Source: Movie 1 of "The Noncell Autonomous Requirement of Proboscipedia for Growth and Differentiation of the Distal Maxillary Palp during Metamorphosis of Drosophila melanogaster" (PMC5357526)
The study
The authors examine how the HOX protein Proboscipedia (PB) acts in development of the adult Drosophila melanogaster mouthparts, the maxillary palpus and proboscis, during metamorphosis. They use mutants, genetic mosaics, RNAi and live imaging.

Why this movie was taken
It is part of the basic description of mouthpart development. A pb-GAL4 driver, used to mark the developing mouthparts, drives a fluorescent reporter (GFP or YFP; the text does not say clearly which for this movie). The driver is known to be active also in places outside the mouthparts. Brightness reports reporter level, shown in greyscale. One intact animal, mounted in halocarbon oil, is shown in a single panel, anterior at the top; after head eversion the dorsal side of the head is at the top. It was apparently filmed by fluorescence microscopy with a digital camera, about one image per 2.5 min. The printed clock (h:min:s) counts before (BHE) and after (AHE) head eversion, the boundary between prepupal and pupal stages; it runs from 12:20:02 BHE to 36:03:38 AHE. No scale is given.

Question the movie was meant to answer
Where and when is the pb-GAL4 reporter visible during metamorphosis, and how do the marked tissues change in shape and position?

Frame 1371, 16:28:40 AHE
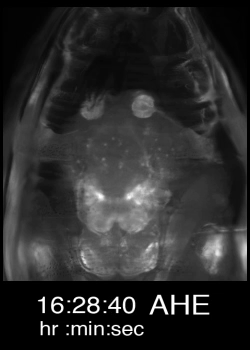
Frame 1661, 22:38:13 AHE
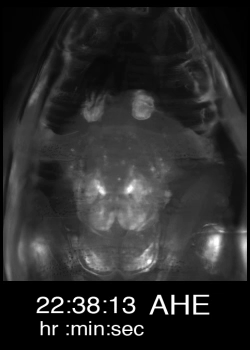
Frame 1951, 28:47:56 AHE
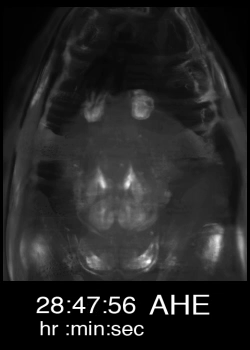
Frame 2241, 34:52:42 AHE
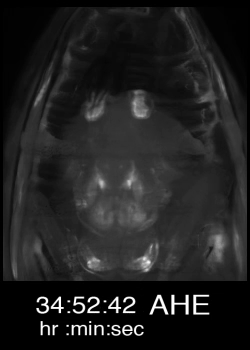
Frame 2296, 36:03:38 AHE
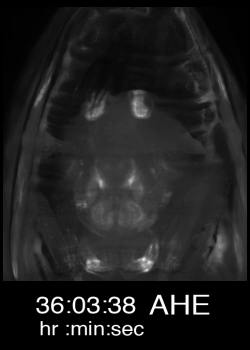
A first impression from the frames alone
A sharp labelled spike forms at each palp base and looks like a structure separate from the palp body. Seen: the intense inner tips steepen and become forward-tapering spikes by about 24:54 AHE. They stay bright while neighbouring label dims, then shorten and dim by 34:37. A dim spindle beside each spike keeps its place. Known: flies have an internal rod-like maxillary stipes near the palp base, and palp sensory axons must run toward the brain. Inference: the spike could be a stipes-like apodeme, a nerve bundle or a muscle, with the spindle as the true palp. A tightly folded palp epithelium seen edge-on is the simplest alternative.

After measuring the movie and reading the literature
The bright spike is probably the palp's socket
In one developing fly head, a glowing spike beside each feeler-like mouthpart is most likely folded skin that becomes the feeler's socket, as the authors say for its earlier stage, though this was not tested after about 20 hours.

The late spike was not tested directly: no section, stack or marker covers it after about 20 h, and the fixed 36 h antibody image shows the palp but no obvious bright spike (Figs. 2C-D). What follows is therefore a most likely identity.

A fly's maxillary palp is a small sensory club set in a socket near the proboscis. The future palp region first lights up as a pair of bright bars. The first reader noticed that the inner end of each bar becomes a sharp spike that looks separate from the palp.

The spike is real on both sides of this one animal. The left core moves forward and inward and turns towards the body axis. The right can be followed cleanly only from about 15 h. A faint point reaches its full forward extent by about 24 h. The spike was 1.4-2 times as bright as the palp at 14 h and 3.7-5.2 times at 27 h; some clipping occurs before 25 h, but the contrast outlasts it. The spindle hardly moves. Late dimming is mostly a fade shared with neighbours, and shortening is slight.

The best reading is skin at the palp base. Label between spike and spindle is stronger than between spike and labial lobe in 12 of 12 comparisons, though this is in projection and weakens late on the left. A confocal movie of another animal, with the same driver in its YFP panel, shows on its one scorable side a bright inner arm joined above to a dimmer outer lobe, at 7 of 7 times. Ubiquitous GFP shows a similar difference, so thick or folded tissue accounts for part of the brightness. That movie stops near 19 h.

The paper had already described the earlier spot. It says a bright spot is pushed dorsally as the palps differentiate and assigns it to maxillary socket cells, and Fig. 2M shows the spikes at 27:39. A later study with a pb-GAL4 driver reports lasting label in socket, palp and proboscis.

So the reader was probably right that the spindle is the true palp and the spike another part. Apodeme, nerve or muscle has no direct support but is not excluded, and the lacinia, a neighbouring fold with wg-GAL4 activity, is the stronger rival. What the paper leaves unsaid is modest: the tapered shape and the longer-lasting relative brightness. Driver activity, reporter persistence and tissue thickness cannot be told apart here.

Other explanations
Lacinia fold rather than socket (about 0.15). For: wg-GAL4 marks paired rods medial to the palps that the paper calls lacinia, and it says tissue around the palp gives socket and lacinia. Against: the authors place the pb-GAL4 spot in the socket; the lacinia is unaffected in pb nulls. Untested: movies are different animals, not co-registered.

Apodeme, nerve or muscle, including a stipes-like rod (about 0.1). For: tapering, rod-like; the paper says the driver is active in the PNS; the left connection to the palp weakens late. Against: it starts as a broad patch of the palp field, and at 11-19 h the matching confocal arm looks like thick tissue joined to the palp. No marker was used. An apodeme could itself bud from this epithelium.

Optical overlap, clipping or fading alone (about 0.05). Against: confocal repeat (1 side), match on 2 sides, and contrast persists without clipping. Fade does explain most late dimming.

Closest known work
PMC5357526 (opened; source, nearest): same movie and spot, assigned to the socket and described as pushed dorsally. Left as new: only the taper, the numbers for brightness, and the 28-36 h course.
PMC8580299 (opened, passages): live pb-GAL4 GFP; domains separate from about 9 to 56 h after head eversion into a stable pattern in maxillary socket, palps and proboscis; pb and Dfd overlap in socket cells. Same tissue and later times. No spike mentioned in the passages read; its figures, S2 and movies not seen.
PMC7316511 (opened, passages): adult proboscis muscles and apodemes; no match to this pupal structure in the passages read.
PMC3854539 (opened, passages): Wnt6 needed for palps; nothing on this structure in the passages read.

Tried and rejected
My first draft read the green panel of Movie 2 as the pb-GAL4 reporter; the legend shows it is ubiquitous GFP. The comparison was redone in YFP with the printed 'mx' labels masked.
The claim that spike and palp connect around the front while a dark gap lies straight between was withdrawn: with better end points the straight line is nearly as bright as the best path (R 119 versus 120 at frame 1837; L 94 versus 103). The dark gap lies only behind, at row 193. A control pair was added because that test had none.
Strong shortening was rejected: it depends on a half-maximum threshold.
Movies 3 and 4 could not place the spike as lacinia or socket: other animals and drivers, ending before 19 h.

